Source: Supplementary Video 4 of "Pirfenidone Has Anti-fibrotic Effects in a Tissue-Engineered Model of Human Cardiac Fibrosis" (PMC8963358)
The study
The authors embed human induced pluripotent stem cell-derived cardiomyocytes (iPS-CM) and human fetal cardiac fibroblasts (hfCF) in a light-crosslinked gelatin methacryloyl (GelMA) hydrogel, and use these 3D cardiac tissue constructs to study fibrosis and test a drug.

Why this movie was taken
It is part of the set-up of the model, in which cell density and the iPS-CM to hfCF ratio were varied and beating was monitored. This construct has 50 million cells/mL, 70% iPS-CM and 30% hfCF, in 7.5% GelMA, filmed at day 6 after fabrication. No TGF-β1 or drug had been added; those treatments start at day 7. Single greyscale panel, apparently transmitted light with no fluorescent marker. Constructs were cast as drops between 450 µm high spacers and cultured in suspension. Frame interval, playback speed and scale are not stated.

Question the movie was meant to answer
Is there any contractile movement in the construct at this cell density and ratio, and if so, how is it distributed across the field and over time?

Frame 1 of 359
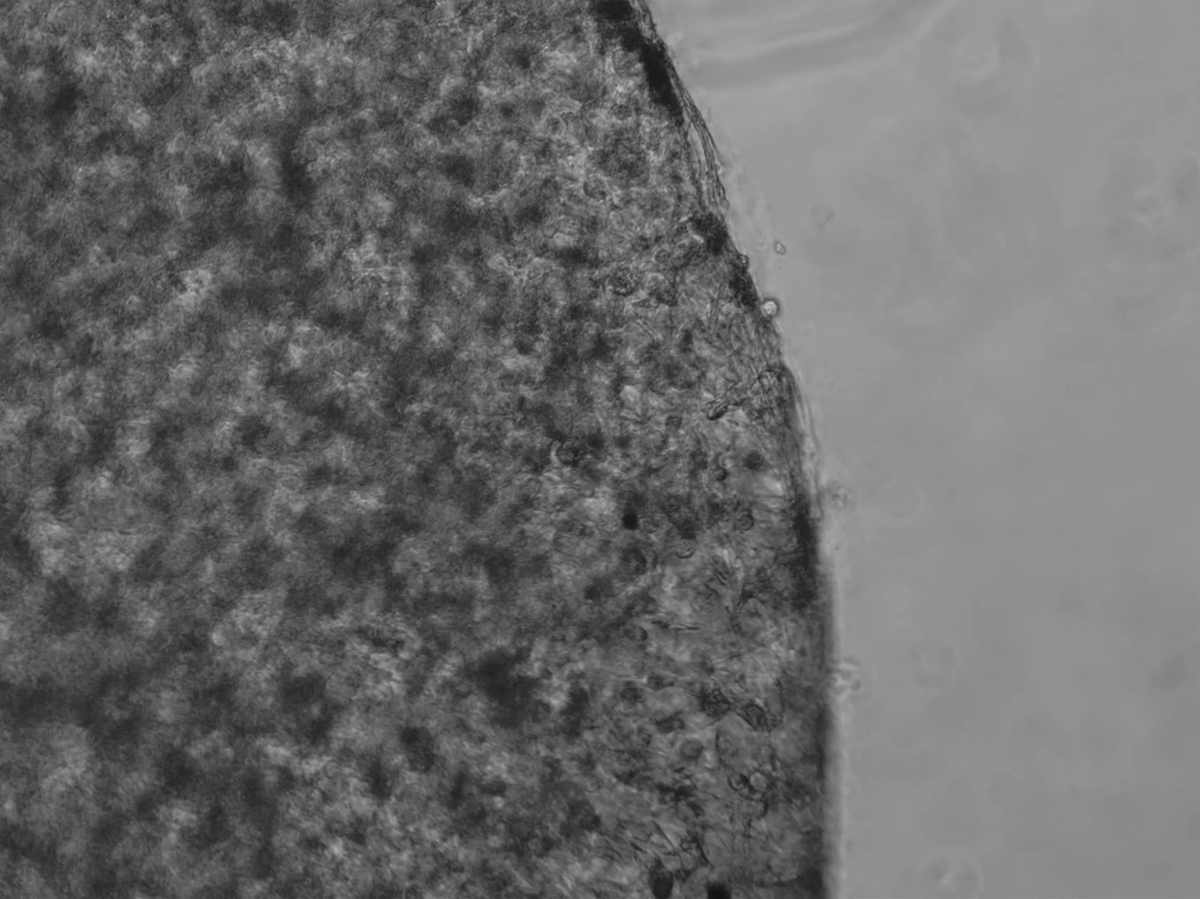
The construct is a small engineered piece of heart muscle, in which iPS-cardiomyocytes and fetal cardiac fibroblasts share a gelatin-based gel that both can grip through integrins. Immature cardiomyocytes of this kind typically fire on their own: each action potential lets in calcium, the sarcoplasmic reticulum releases more, and the sarcomeres shorten. Gap junctions pass excitation between touching cells, so a connected network can beat as one, while isolated clusters twitch at their own rates. Fibroblasts do not beat; they spread, remodel the gel and may help or hinder coupling. The movie tests whether, after six days and before any TGF-β1, this 70:30 mix contracts, and whether locally or together.

A single frame cannot show beating, so the contractile state is still unknown. The tissue is crowded: cells stacked through its depth scatter so much light that the interior is a dark mottle without single-cell outlines. Toward the thinner margin, rounded cells lie among elongated ones, and thin strands run along the free edge, probably spread fibroblasts, though shape alone cannot identify them. The rim is smooth and largely intact, with only a few round cells or fragments on or beside it. Because the medium beyond contains no tissue, displacement of this edge would reveal shortening of the whole construct, whereas movement confined to the interior would suggest local contraction.

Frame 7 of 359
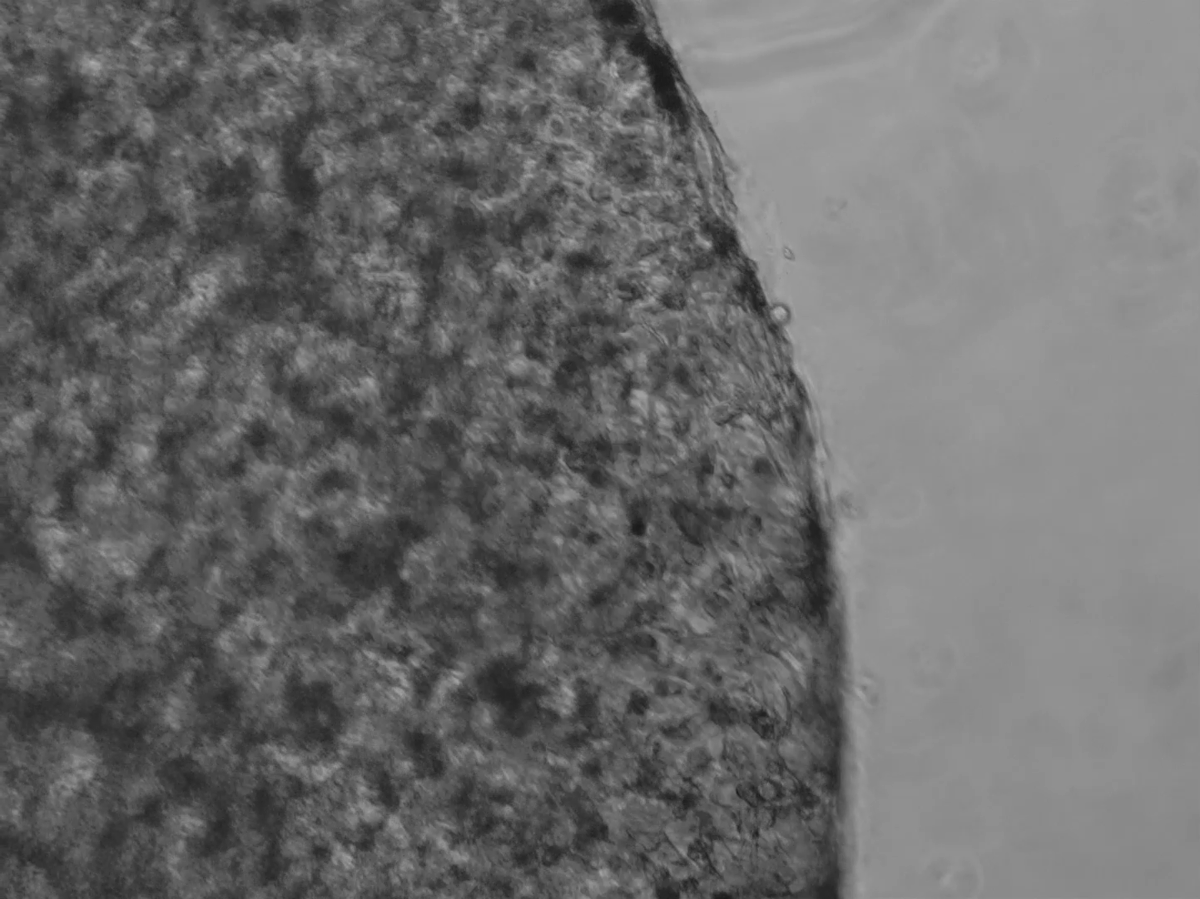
The construct has begun to move as a mechanically linked tissue: its free rim swings outward, and away from the upper rim, while the dish background stays put, so this is not the stage shifting. The motion is already clear by frame 4, where about two-fifths of the excursion is done, and continues to the current frame. That pace suggests an active stroke or its recoil rather than slow spreading or gel swelling. Displacement is greatest at the lower rim, but the deep interior moves the same way by roughly half to 60% as much, and embedded cells and an attached round cell travel too. Force is therefore probably carried through cell contacts and GelMA across the whole visible field.

Marginal cells also change in sharpness and appearance, suggesting that the tissue shifts or tilts through the focal plane as well as sideways. Outward movement could be relaxation after cardiomyocyte shortening, or bulging as cells contract elsewhere. Drift or tilting of this construct is not excluded; a return and repetition would establish beating.

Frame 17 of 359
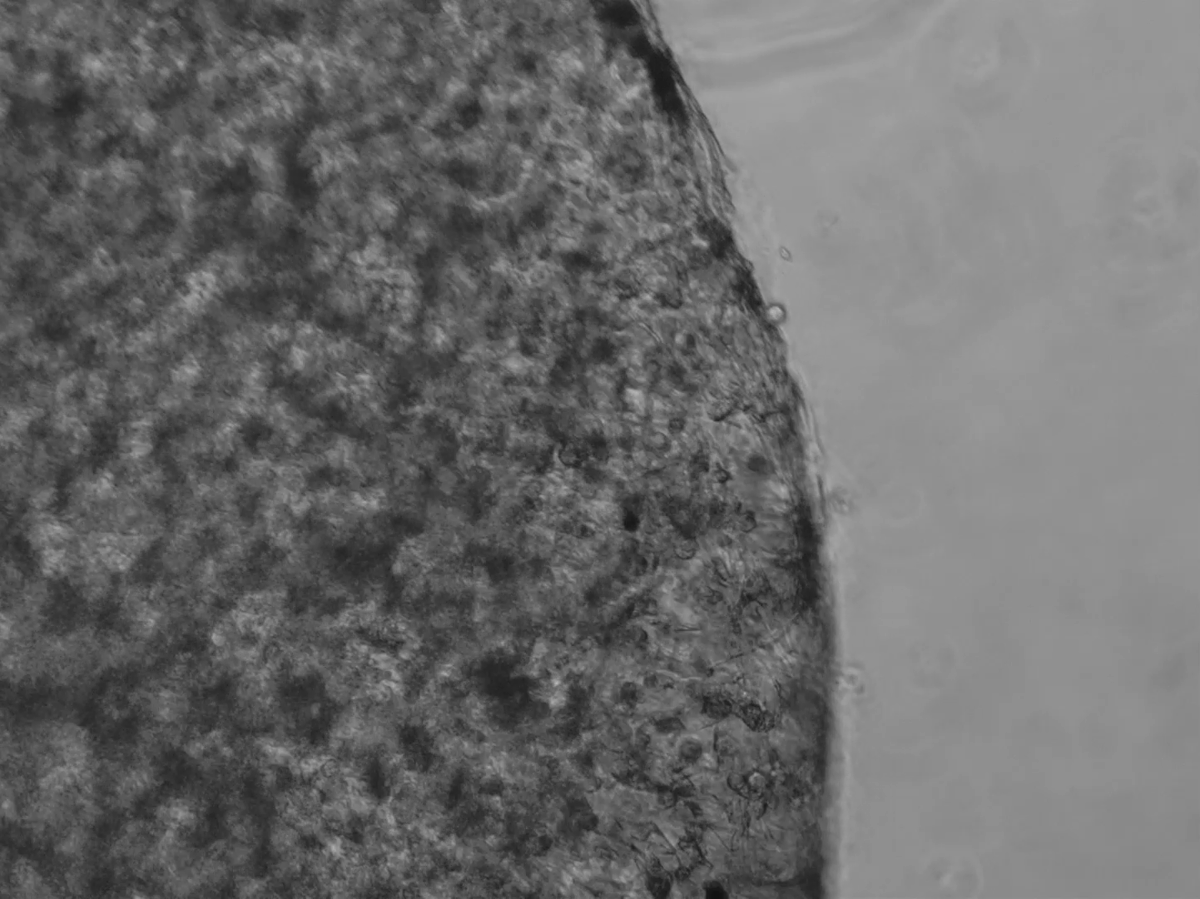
The construct finishes its outward swing and then pulls back inward, the return that the outward swing left open, and the likeliest cause is cardiomyocytes beating together. The rim first travels about half as far out again, turns near frame 11, then retracts well inside its starting position for this interval. The retreat is not confined to the edge: deep tissue at the level of the lower rim comes back about two-thirds as far, in the same direction. Tissue around the upper rim swings out clearly by frame 11 and is only partly back by frame 17, so its small net shift hides a full stroke.

The visible field therefore moves largely as one block, with extra travel at the lower rim, rather than the marginal zone shortening alone. Cells within it and the round cell stuck to the rim go the same way, so many are probably carried passively through shared gel and cell contacts. Marginal cells change sharpness, so tilt may add to this. Fibroblasts pulling on the gel would normally be too slow to reverse this way, but one reversal does not yet show a rhythm.

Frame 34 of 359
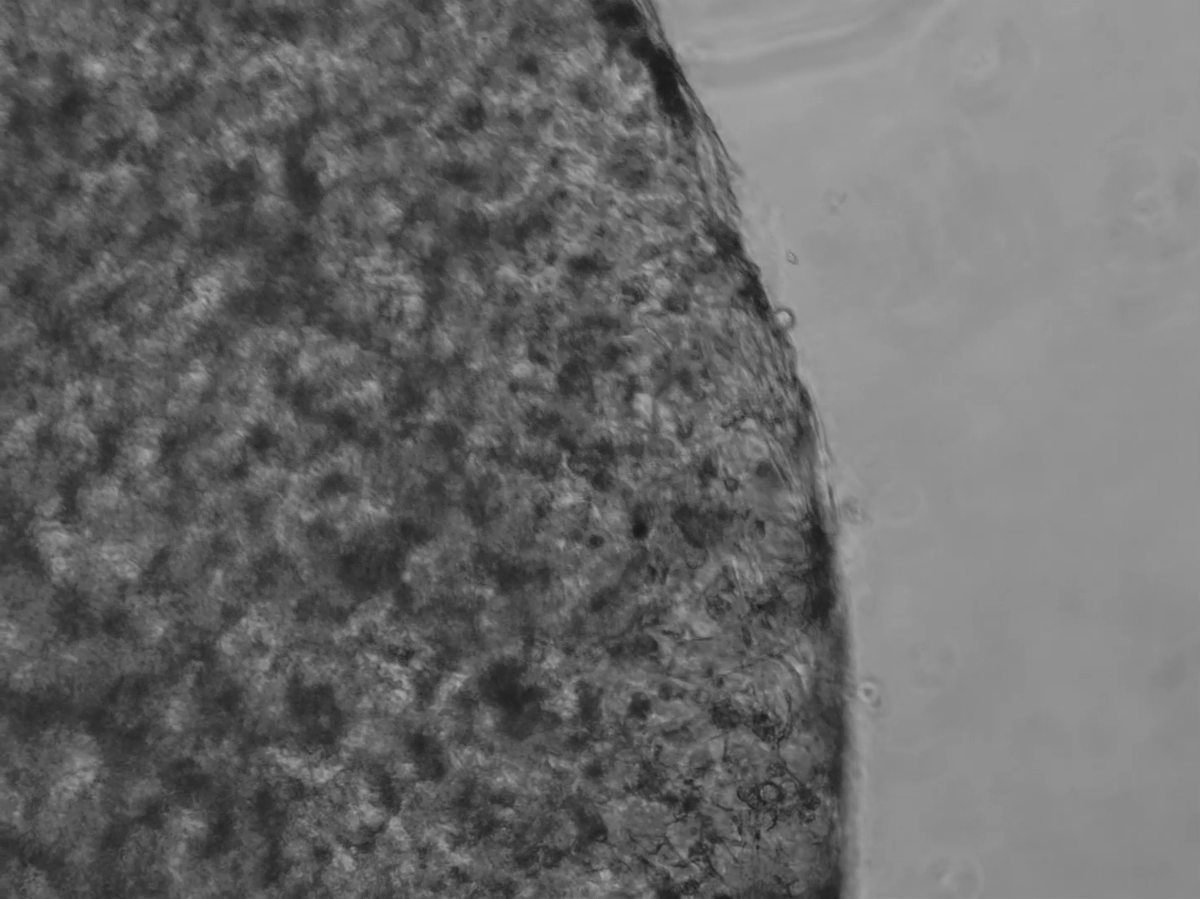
The construct repeats its outward swing, completing an out–in–out sequence, which fits cardiomyocytes beating better than one-way drift. The rim first creeps slightly farther inward until about frame 24, then reverses by frame 28 and moves outward in growing steps until the current frame. The lower margin travels most, but the dark marginal cell and the deep interior at the same level cover about 70–75% of its distance. Tissue near the upper rim, deep and marginal alike, shows the smallest net shift because it had not finished its previous return at the start. The tissue thus travels largely as a block, and only the outer marginal band widens visibly.

The timing makes the earlier reading of inward movement as shortening less secure: a tissue lingering inward and then accelerating outward could instead be resting inward, with cardiomyocytes contracting elsewhere and pushing or tilting this margin out. Relaxation with elastic recoil remains possible. Several marginal cells blur while others come into focus, so tissue also moves through the focal plane. More cycles are needed to establish a regular rhythm, and where excitation begins cannot be told from displacement here.

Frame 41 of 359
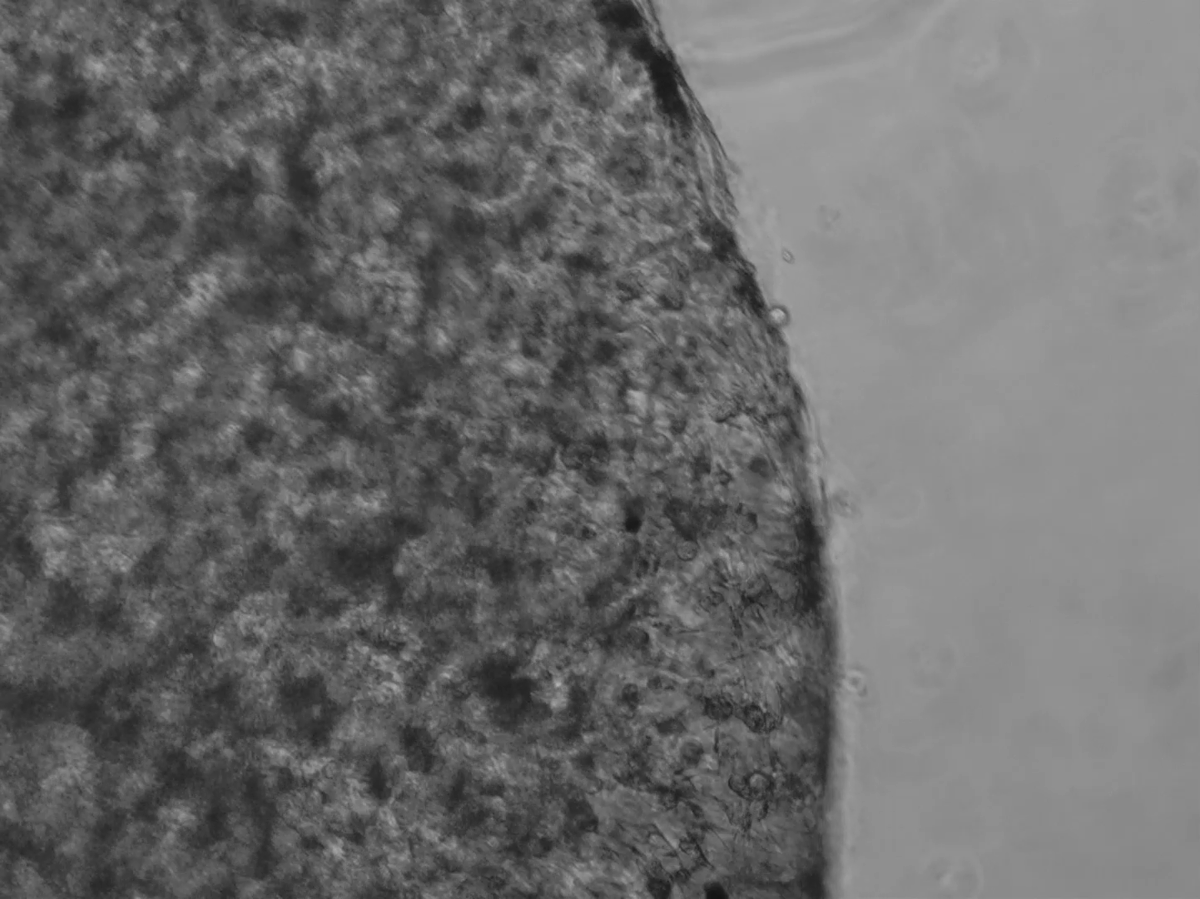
The construct pulls its margin back in a second time, completing a second out-and-in cycle, so repeated cardiomyocyte contraction is now much more likely than drift, although two cycles do not establish a regular rhythm. The lower rim starts back gently and most of its displacement comes in the last step, although each camera image lasts three or four frames, which exaggerates suddenness. Such a collective reversal suits sarcomere shortening across coupled cells, and swings back some weight to inward movement being the active stroke; elastic recoil after an outward push is still possible.

The lower rim and the cells just inside it move both inward and along the margin toward the upper rim. The deep interior at that level goes the same way, about two-thirds as far. Tissue around the upper rim is not still: it first swings farther out, by about frame 38, and is coming back at frame 41, so it runs later through the same stroke. The whole field is thus being carried back, with GelMA and cell contacts joining the cells. Rounded marginal cells come into sharper focus, so tilt still contributes. Shared motion cannot separate cells that contract from fibroblasts and neighbours carried passively.

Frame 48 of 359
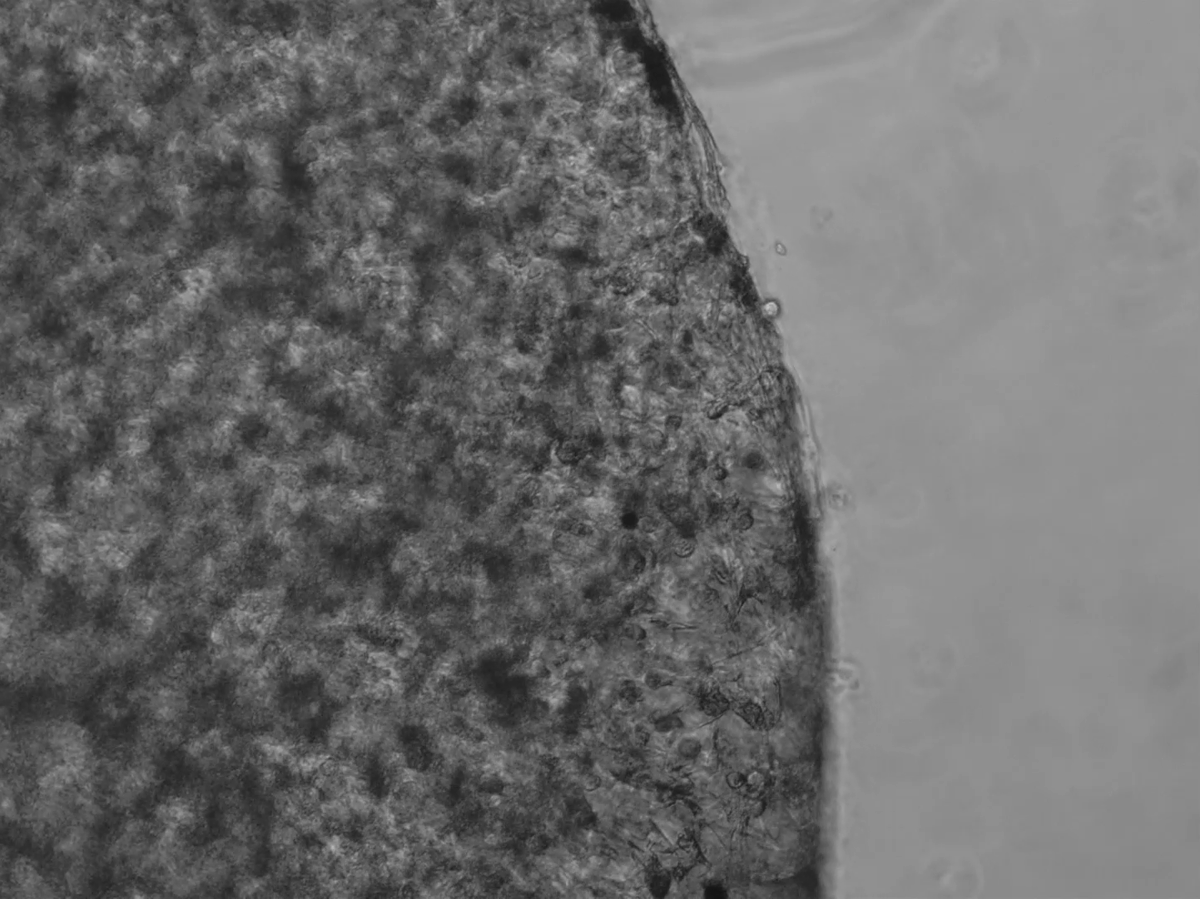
The construct is finishing its second inward stroke and settling into a more stable position. The rim and the round cell attached to it cover most of their distance by frame 44, then only creep. Slowing like this fits shortening cardiomyocytes loading the stretched GelMA until force and resistance balance. It fits relaxation equally well, with elastic tissue settling as calcium is cleared and cross-bridges detach, so the active direction remains unresolved.

The upper part of the field now moves most, because it started its return later. The upper rim, its attached round cell and the deep tissue at the same level all draw in farther than the lower rim, and deep tissue at the lower level moves about half as far as that upper tissue. The deep interior is therefore not held still by surrounding bulk; it follows the same stroke as the margin beside it. As sideways motion fades, elongated and rounded cells along the margin keep sharpening. Some of this is loss of motion blur, but this edge is probably still moving through the focal plane, so displacement captures only part of the beat.

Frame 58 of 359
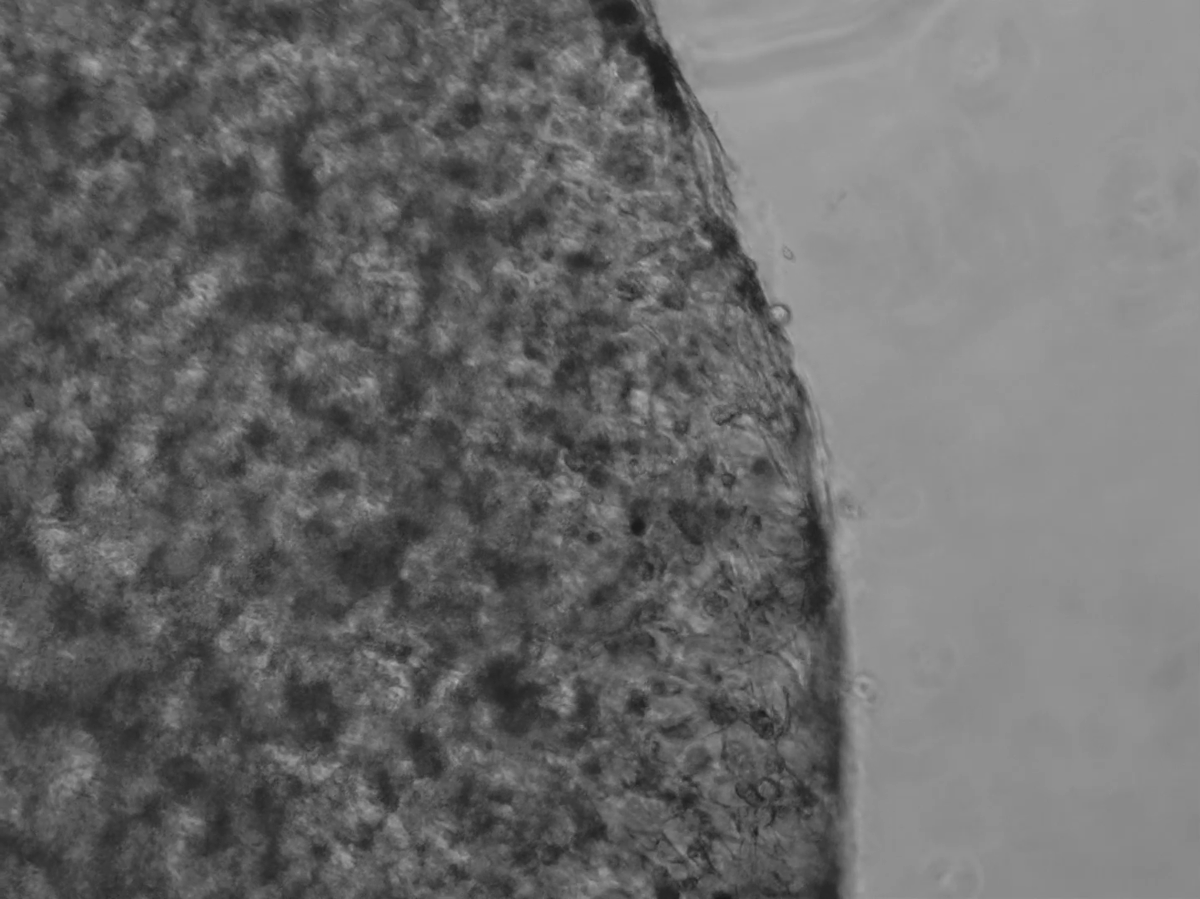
The construct makes a third outward swing after a quiet hold, and this strengthens the case for spontaneous, paced cardiomyocyte beating. The rim is nearly still for the first half of the interval, starts outward by frame 54 and covers most of its distance by the current frame. Outward swings now recur about every 25 frames, a fairly even spacing that suits pacemaking by a coupled network better than drift.

The hold followed by a departure resembles diastole ending in a twitch. I therefore lean back toward inward being the resting position, with cardiomyocytes elsewhere probably shortening and pushing or tilting this margin out, although delayed elastic recoil is not excluded.

The lower rim travels about 1.4 times as far as a dark cell just inside the margin, and the deep interior at that level moves about as far as the dark cell. The tissue between rim and dark cell therefore appears to lengthen slightly, perhaps passively stretched or squeezed outward, while everything deeper is carried together. Marginal cells blur as they move, consistent with tilt, although motion blur contributes.

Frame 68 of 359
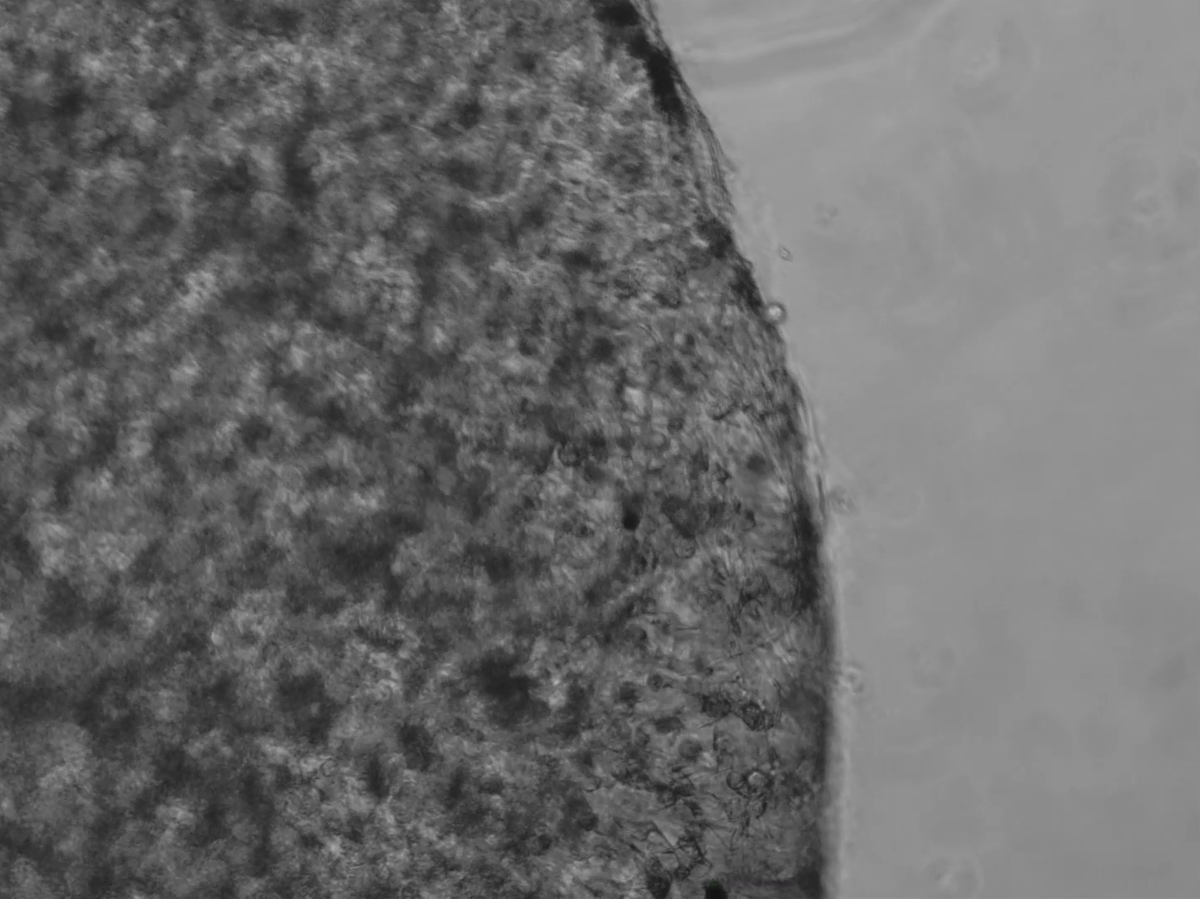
The construct completes a third beat: its margin swings farther out to a peak near frame 61, turns around early in the interval, and then retracts past its starting position. Outward peaks have now come near frames 11, 34 and 61, so a spontaneous pacemaker driving coupled cardiomyocytes is much the best explanation. An outward excursion followed by a return to a hold fits a twitch that pushes or tilts this edge out, with the return being relaxation and elastic recoil. Edge motion alone cannot prove that order.

The lower rim retracts about 1.3 times as far as the dark cell just inside it, and the deeper tissue at that level about as far as the dark cell. The outermost band thus narrows, probably as stretched GelMA and cells recoil, while the rest returns as a block. The round cell higher on the rim returns later, but so does the deep tissue at its level, so this is not a lag of the edge behind the interior.

Marginal cells are sharp near the turnaround and smear during retraction, so motion blur matters. Yet the turnaround brings different cells and outlines into focus from those seen in the inward hold, so the tissue also moves through the focal plane.

